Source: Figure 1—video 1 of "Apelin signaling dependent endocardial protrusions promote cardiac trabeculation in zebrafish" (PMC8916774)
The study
The authors use live zebrafish embryos to examine how the two cell layers of the early heart, the inner endocardium and the outer myocardium, which are separated by a matrix called cardiac jelly, interact during heart development.

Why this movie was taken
It is part of the basic description of the two layers in an unmanipulated heart, filmed while beating; most other imaging in the paper used stopped hearts. The embryo is 48 hours post-fertilization, Tg(myl7:mCherry-CAAX); Tg(cdh5:Gal4ff); Tg(UAS:LIFEACT-GFP). Magenta is mCherry on the membranes of myocardial cells; white is LIFEACT-GFP, marking the actin cytoskeleton of endocardial cells (the cdh5 driver also labels other endothelium). Single panel, spinning disc time-lapse, ventral view with anterior to the top; the heart has an atrium and a ventricle, not labelled in the frames. Embryos were in low-melt agarose with low-dose tricaine. Beating hearts were acquired at 100 frames per second; the playback speed of this file is not stated and some frames are repeated. No clock or scale bar is visible.

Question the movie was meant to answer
How do the endocardium and myocardium, and any contacts between them, behave as the heart contracts and relaxes?

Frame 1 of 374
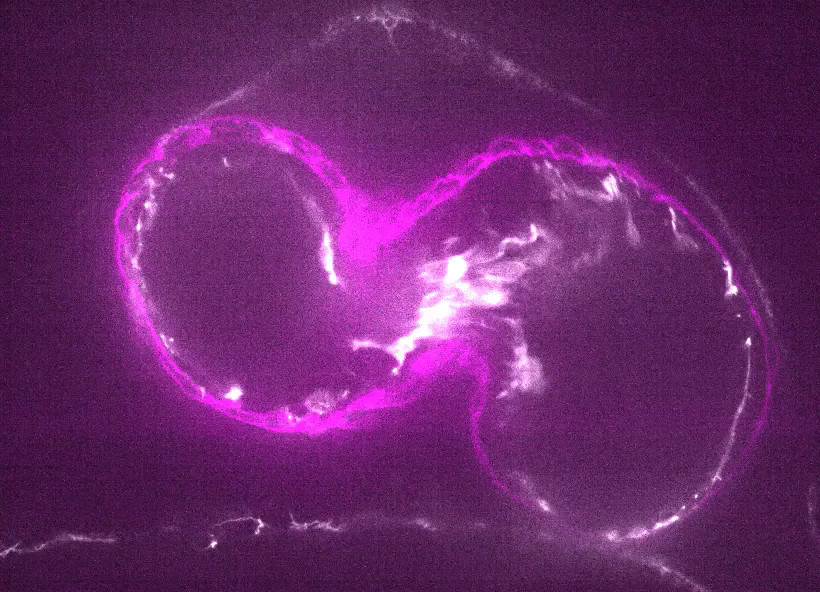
This is the two-chambered heart of a 48 hpf zebrafish, a muscular tube lined by endothelium. The myocardium, outlined by membrane mCherry, generates the force. The endocardium, marked by LIFEACT-GFP in its actin cytoskeleton, lines the lumen, and unlabelled cardiac jelly fills the space between them. Normally the atrium contracts first and pushes blood through the atrioventricular canal, then the ventricle ejects it. The soft jelly has to pass each deformation on to the endocardium, and any cell contacts crossing it would tether the layers. The movie can show whether the layers move together, and where they touch or separate.

The chamber with the thicker, more strongly labelled wall is most likely the ventricle, and the larger, thin-walled one the atrium. The ventricle is rounded and broad, while the atrial endocardium is crumpled near the canal, which would suit a full ventricle and a freshly contracted atrium; one frame cannot fix the phase, and the atrium's greater size does not mean it is filled. Endocardium runs close beneath the ventricle's outer wall but stands well away from the muscle near the canal, which suggests thicker jelly there. Actin signal is strongest in the canal, where valves will form. Short actin-rich projections point toward the myocardium in places; whether they are true contacts is not yet clear. Labelled endothelium outside the heart provides a reference that does not belong to either chamber.

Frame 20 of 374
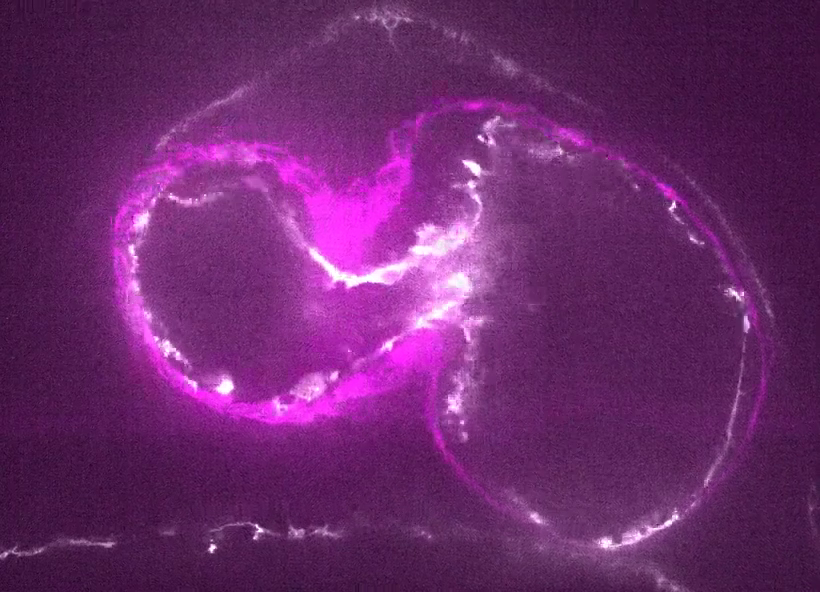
The ventricle is starting to contract from near its fullest, while the atrium relaxes and fills. Ventricular myocardium draws inward and its upper wall looks thicker, as expected when muscle cells shorten. The atrium widens toward the canal and lifts at its roof, while its far wall hardly moves. The canal shifts toward the ventricle, so the shortening ventricle probably pulls on the atrium and helps it fill.

The endocardium follows the muscle but also folds by itself. Canal endocardium unfurls from a bunched mass into two actin-rich sheets with lumen between them, narrowest at the atrial end; whether the canal is sealed there is unclear, and some change may be tissue moving through the focal plane. Under the ventricle's upper wall, a strand of endocardium now stands off the myocardium, while along the outer curvature the layers stay close. Jelly, or local contacts, probably allow this uneven coupling.

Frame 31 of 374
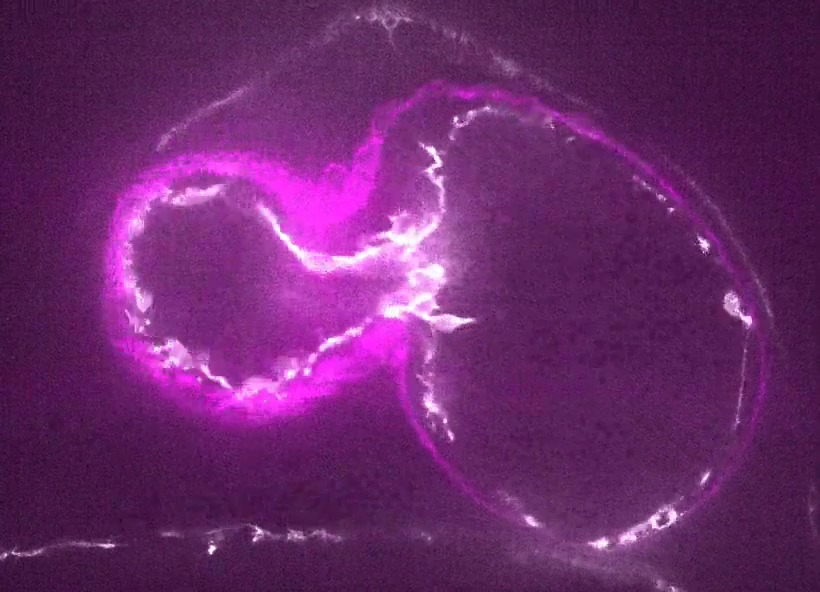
The ventricle is now well into contraction, and the atrium is still filling. Ventricular myocardium shortens and thickens while its lumen shrinks: the lower wall moves inward and the canal is drawn toward an outer curvature that barely shifts. Because the far atrial wall stays put, this pull stretches the atrium from the canal side, which strengthens the idea that ventricular contraction helps it fill.

The ventricular endocardium cannot shorten like muscle, so it probably buckles as the lumen shrinks. Its lining becomes more folded, and along the lower outer curvature it now lifts off the myocardium in places, so the close fit noted earlier there is not constant through the beat. In the canal, the two endocardial sheets crowd together at the atrial end, which would limit backflow, though a seal is not resolved. A pointed, actin-rich projection appears there, directed into the atrial lumen rather than toward muscle; it may be a fold or cell entering the focal plane. The wide gap beside the canal persists on the atrial side, as the two layers travel together.

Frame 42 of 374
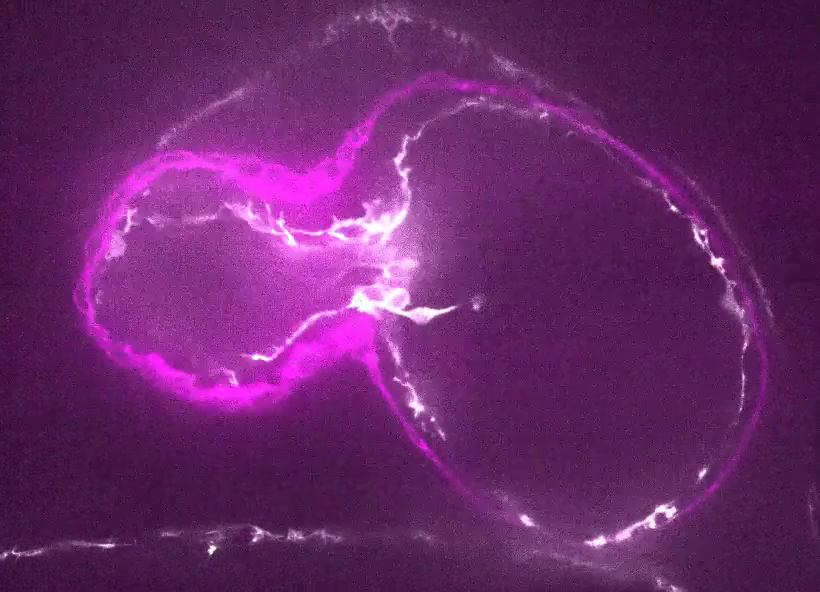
The ventricle ends this interval near the close of its contraction, with the atrium still filling. The canal moves further toward the ventricle and stretches the atrium while the far atrial wall holds. Now, however, the ventricle's outer curvature moves the same way, so the chamber shifts without shortening along this axis, and its outer wall looks thinner. Because the myocardial outline still shrinks by several per cent as the upper and lower walls close in, general relaxation is unlikely; a push from the filling atrium, blood displaced toward that end, or a change in optical section fit better. The simple picture of the canal being pulled toward a fixed outer curvature no longer holds here.

The endocardium now separates further from the ventricular muscle. Its upper sheet crosses the chamber well inside the wall, edged with short actin-rich spikes pointing into the jelly; some come close to myocardium, but none is clearly attached. Along the lower wall the sheet peels away, leaving a small actin-rich fragment beside the muscle, perhaps a local tether. Missing outer lining may simply be out of plane. In the far atrial wall, separate endocardial patches become a thin strip close to the myocardium, consistent with stretch or entry into focus.

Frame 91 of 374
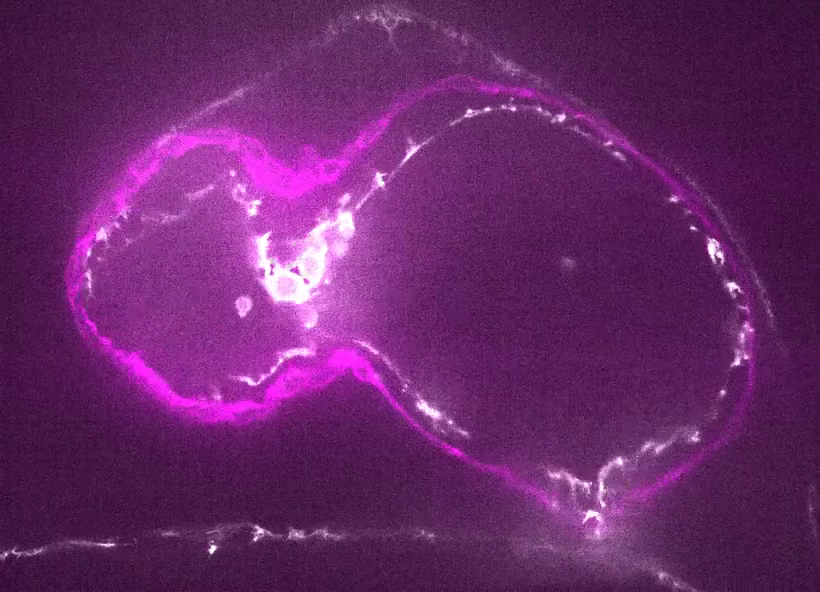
The ventricle finishes emptying, rests near its smallest size, and then begins to fill as the atrium starts to contract. Its myocardial outline is smallest around frames 48–57, when the atrium is largest, and changes little until about frame 82. In that pause the outer wall thins and dents inward, as a relaxing, nearly empty chamber might. Only then does the ventricle spread outward, while the lower atrial wall draws in and its endocardium bunches and lifts off the muscle. At the lowest atrial corner the lining meets a break in the myocardium, probably the inflow region.

With the chamber this small, the lining at the outer curvature stands about twice as far from the muscle as when the ventricle is full. Branched endocardial protrusions span that jelly, and the authors' arrows mark apparent contacts at their tips (frames 50–83), with one more beneath the upper wall near the canal (from about frame 64). Jelly is also thickest at end-systole in other embryonic hearts [PMC6463132]. The protrusions could be fixed tethers drawn out as the lining retracts, and the lining returns toward the muscle as filling begins.

The upper canal endocardium appears within a few frames as a rounded, actin-rich, multicellular cushion hanging toward the ventricle, and a gap then opens beneath it. It may swing in with early forward flow or rise into the plane. The pointed atrial projection bends and vanishes, and small round bodies near the gap may be blood cells.

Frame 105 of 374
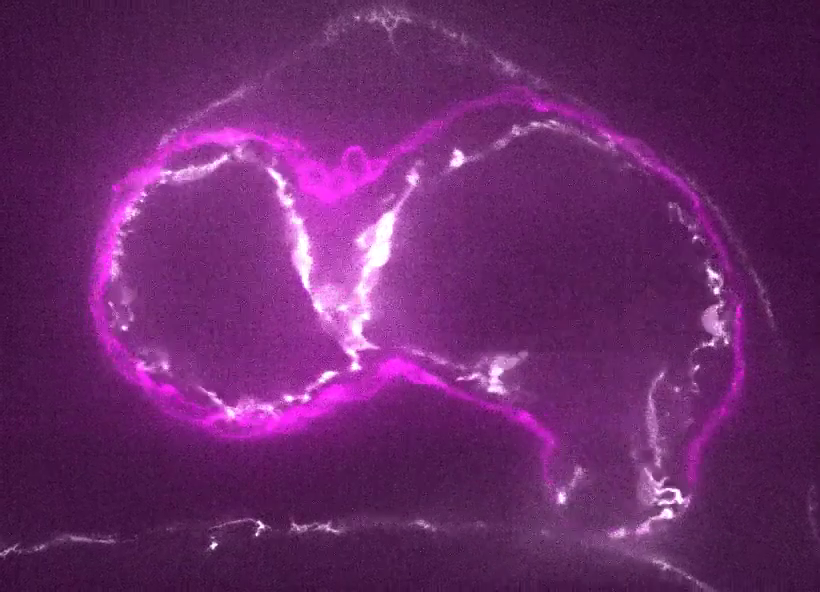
The atrium contracts and drives most of the ventricle's filling, which is not yet complete. The far and lower atrial walls and the canal move inward, a round body, probably a blood cell, drifts toward the canal, and the lower atrial endocardium bunches into an actin-rich clump. The ventricle's outline grows by more than a quarter, and its endocardium spreads into a nearly continuous lining close to the muscle.

The upper canal cushion lengthens from a rounded mass into a jelly-filled wedge whose tip meets the lower canal endocardium by about frame 94, before most of the atrial narrowing. This contact is not closure: the ventricle keeps enlarging by about a fifth afterward, so blood probably still passes above or below this section. The wedge's two arms face ventricle and atrium beneath canal myocardium, as a jelly cushion should. Shifting pressure probably swings it back, although tissue crossing the plane could contribute.

The strand at the atrium's lowest corner splits into two sides of an opening in the myocardium, favouring inflow tract over a tether. Opening there could let blood escape backward.

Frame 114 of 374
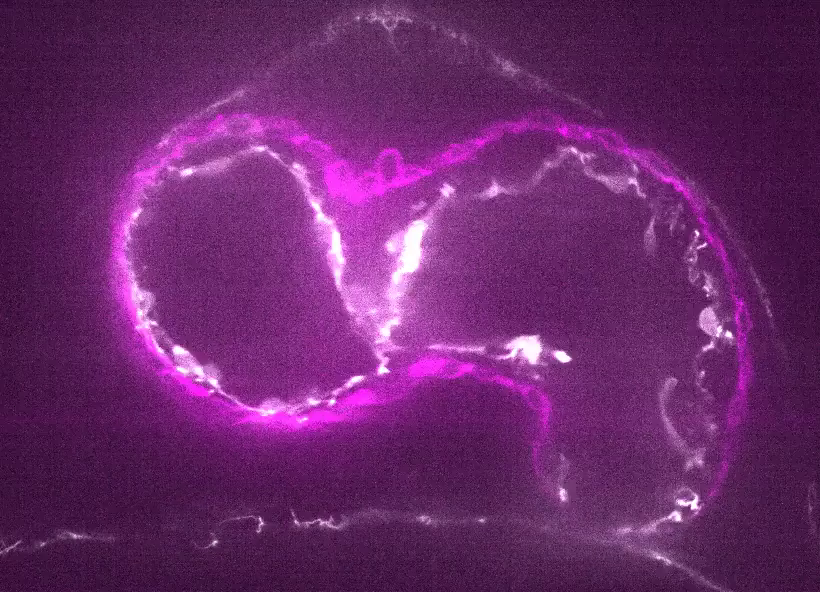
The atrium keeps contracting and appears to pull the rest of the heart toward itself while the ventricle goes on filling. The upper and lower atrial myocardium draws inward while the far wall barely moves, and the canal shifts into the atrium. The ventricle follows: its outer curvature moves nearly as far as the canal, so the chamber gains little length, but its upper wall rises and its outline still grows by about 6%.

The atrial endocardium does not shrink with the muscle. It folds along the upper wall, leaving more jelly-filled space, and lifts off the lower wall as a straight strand ending in an actin-rich clump within the lumen. This takes only a few frames, too fast for actin rebuilding, so folding or movement through the plane is likelier. Ventricular lining stays pressed against the outer-curvature muscle but separated beneath the upper wall.

The canal wedge moves with its tip still touching the lower endocardium. Because the ventricle enlarges meanwhile, some blood probably still crosses the canal outside this section, while the wide inflow gap may let some escape backward.

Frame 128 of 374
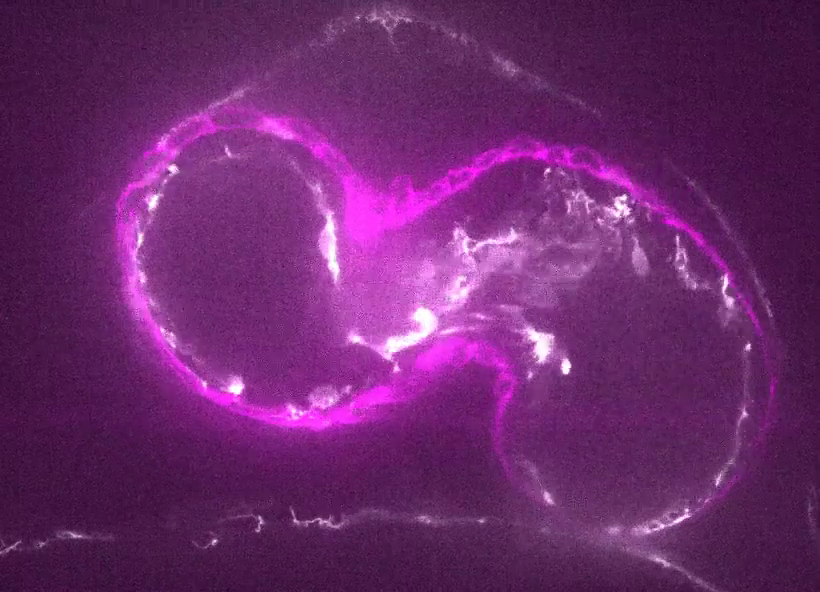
The heart hands over from atrium to ventricle, with different regions in different phases. The inflow half of the atrium relaxes: its far and lower-inner myocardium spreads outward, and the crumpled endocardium on the far lower wall pulls out into a smooth strip, supporting passive folding and unfolding. The atrial roof near the canal is still drawing in, as is the canal itself, whose upper and lower myocardium come together. This fits contraction travelling from inflow to canal. The ventricle reaches its largest outline around frame 119; its upper wall then thickens while its outer curvature barely moves, so it is probably just starting to contract.

The narrowing canal muscle probably squeezes the jelly-filled wedge. Its atrial arm buckles, breaks into pieces in this section and leans into the atrium, while a bright hook stays against the lower endocardium. Rising ventricular pressure could also push it that way, helping block backflow. The ventricular arm loses its lower part, perhaps by leaving the plane, so a seal is unproven. Beneath the atrial roof, the lining changes from an edge to a diffuse mesh, probably a collapsed sheet seen face-on.

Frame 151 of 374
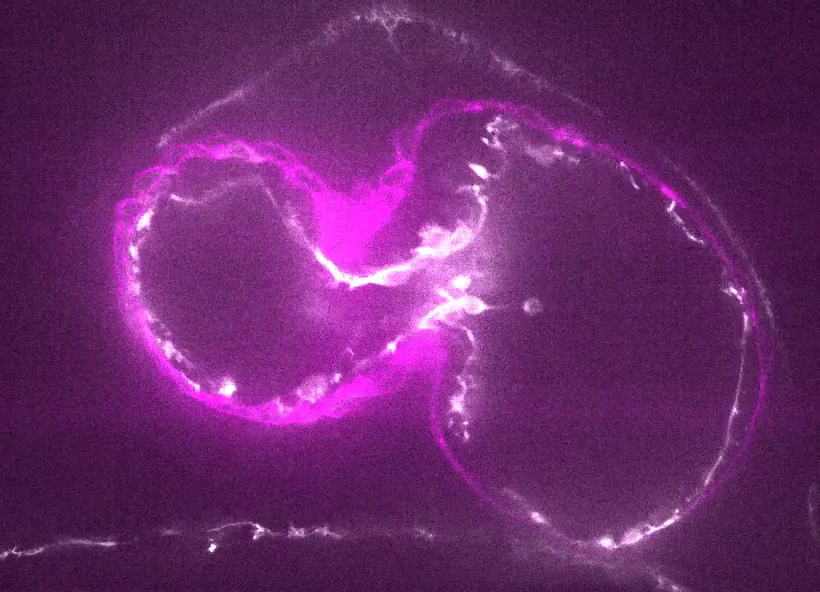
The ventricle now contracts while the canal half of the atrium relaxes and fills. Ventricular myocardium presses down from above and the canal moves toward a nearly still outer curvature, while the atrial roof and lower-inner wall bulge after it. The upper ventricular endocardium stands off as a kinked strand, again fitting a lining that folds away from shortening muscle.

The canal endocardium first packs into a dense actin-rich mass, probably squeezed by late canal contraction. At about frame 140 the upper sheet reappears as a thin strand running into that mass; by frame 144 the mass has resolved into two continuous sheets, leaving a funnel of lumen open to the ventricle and narrow at the atrial end, with jelly behind each sheet. This fits the lumen I described at frame 20. Ventricular pressure spreading the sheets against their jelly could cause it, as could tissue crossing the plane. Crowded sheets probably limit backflow, but no seal is visible.

The pointed projection into the atrium returns, apparently joined by a fine thread to a round body. Its recurrence suggests a real structure, perhaps a tethered cell.

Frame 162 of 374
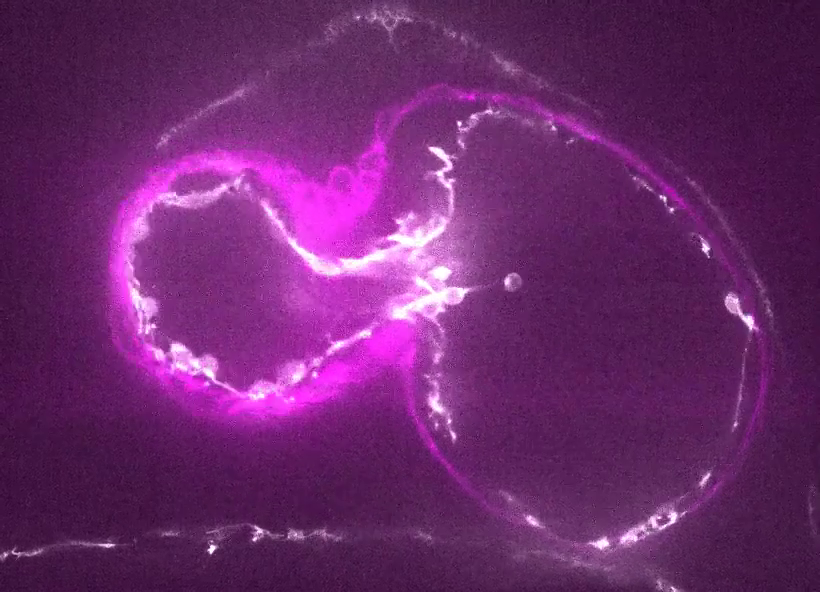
The ventricle is contracting while the atrium keeps filling. The ventricle's upper and lower myocardium close in on the lumen and the upper wall thickens, while the outer curvature barely moves. The canal is drawn toward it, and the inner atrial wall follows against a fixed far wall, repeating the first beat. Over the canal, myocardial cells now bulge outward as separate rounded outlines, probably because shortening cells must thicken, although a changed plane could expose them.

Along the lower outer curvature, endocardial cells round up into the lumen, as expected of a lining crowded into less space. Beneath the upper wall, however, the muscle advances on the lining and the jelly gap narrows to a lens. This weakens my frame 151 reading that the lining folds away there. The lining's peak comes close to the muscle and could be a contact.

The canal sheets stay crowded but visibly apart. The round body and its thread travel with the canal, supporting a tether.

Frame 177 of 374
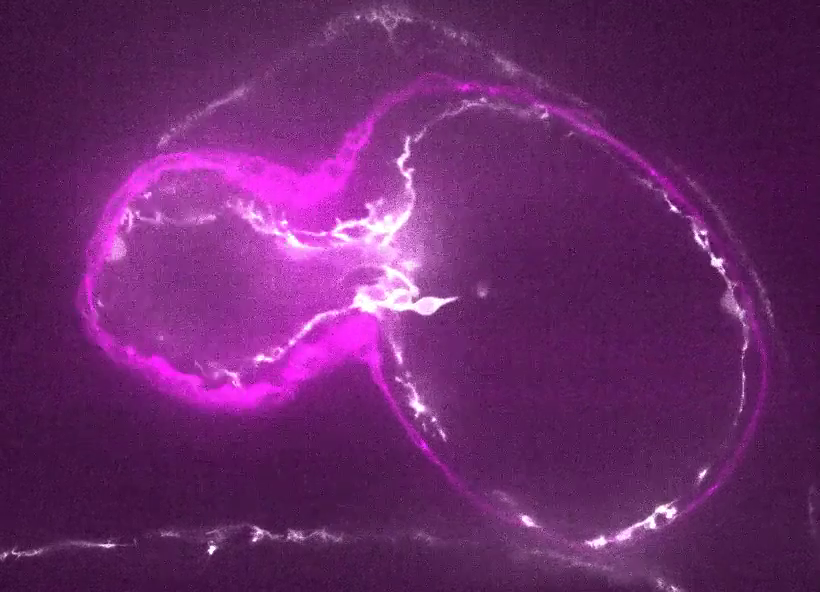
The ventricle is finishing its contraction while the atrium finishes filling. Its myocardial outline still shrinks by about 6%, with the upper and lower walls closing in. After a slow start, the outer-curvature myocardium nevertheless moves quickly outward and thins, and the rounded muscle cells over the canal flatten into a smoother wall; these regions may be yielding or changing optical section while the rest still shortens. The canal moves the same way, so the ventricle shifts without lengthening and the atrium stretches against its fixed far wall. This repeats frame 42, making a regular phase of the beat likelier than chance drift.

The endocardium does not simply follow. Beneath the upper wall the jelly gap reopens around a thin, spiky sheet, with one strand near the outer-curvature muscle that could be a contact. The rounded outer-curvature cells largely vanish, probably carried out of plane. In the far atrial wall, patches again join into a thin strip, fitting stretch or recurrent through-plane motion.

The canal sheets remain apart. The atrial projection now looks like a spindle-shaped cell, while the round body and its thread fade, leaving the tether unproven.

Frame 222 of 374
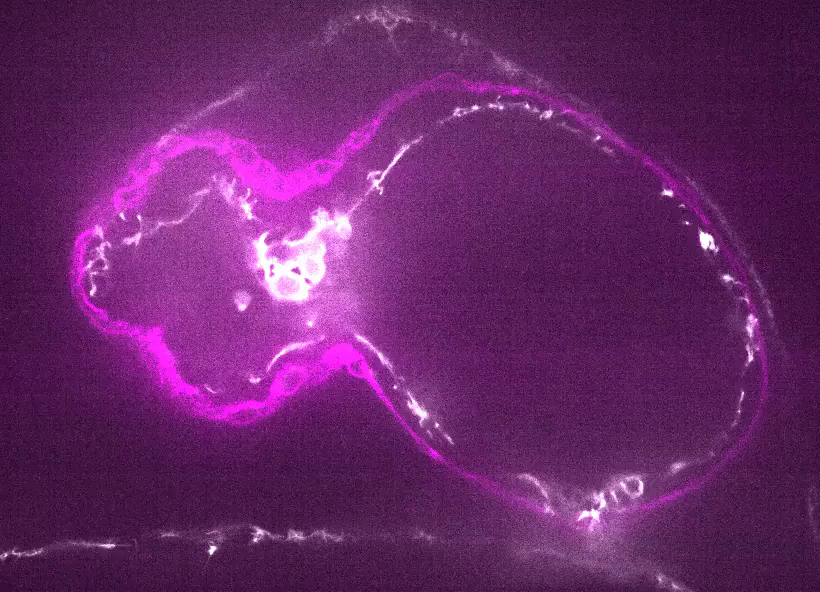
The ventricle finishes emptying, pauses near its smallest size and barely begins to fill before the atrium starts to contract. Its outline is smallest around frames 187–193 and regains only about 7% by the end. Meanwhile its wall thins, the outer curvature moves outward and a notch forms below it, as expected of a slack, unevenly relaxing wall. Endocardium stands well inside the outer curvature and extends branched, actin-rich protrusions to the muscle, where the authors' arrows mark several contacts, plus one beneath the upper wall near the canal (frames 188–217). As in the previous beat, they appear when the chamber is smallest and the jelly widest, which fits recurrent or lasting tethers, though protrusions could also re-enter focus.

Canal endocardium crowds together, then the upper sheet appears in the ventricle as a rounded, multicellular cushion, and a gap opens above the lower sheet. The lining leading to it from the atrial roof straightens, as if pulled. Ventricular relaxation drawing blood forward could drive this before the atrium contracts, and small round bodies, likely blood cells, appear in the gap and then in the ventricle. The spindle-shaped projection bends at its base before vanishing, so flow may deflect it.

Finally, the lowest atrial wall draws inward and its endocardium buckles into loops, again placing the start of contraction near the inflow.

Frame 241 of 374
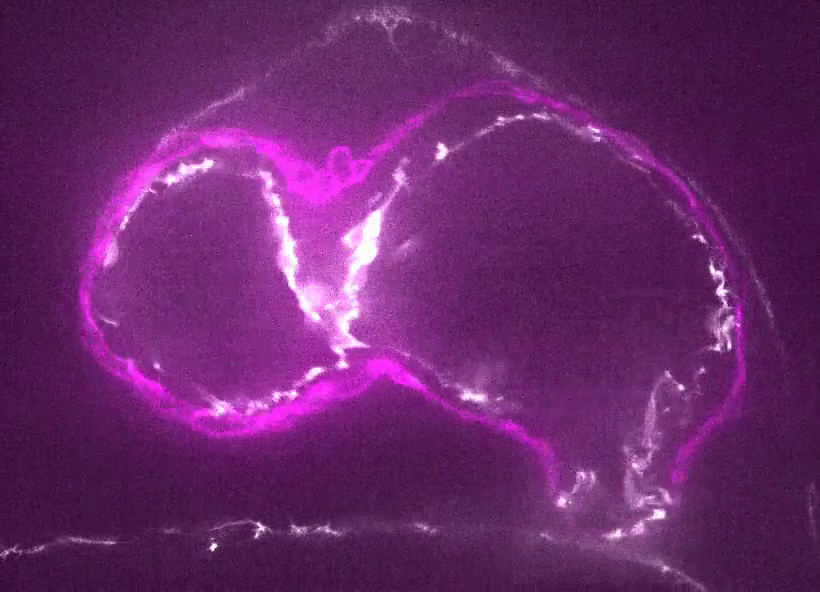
The atrium keeps contracting and fills the ventricle rapidly, repeating the frame 105 phase. The ventricle's outline grows by over a third; its myocardium loses its notch and rounds out. Its endocardium unfolds from a strand standing well inside the upper wall, through a diffuse mesh, into a lining close to the muscle, squeezing the jelly gap. Contacts at the outer curvature could guide this, but blood pressure pressing the lining outward would do the same.

The rounded canal cushion unpacks as its cell cluster draws out into a wedge with two actin-rich arms and jelly between them. Its tip touches the lower endocardium by frame 234, before the inflow gap clearly opens. The ventricle's outline still grows by about 15% after contact, so the canal is probably still open outside this plane.

The far atrial wall moves inward and its endocardium crumples. At the lowest corner, actin-rich edges separate into a wide opening, again suggesting the inflow tract. Recurrence at the same phase makes regular motion, perhaps through the plane, likelier than drift.

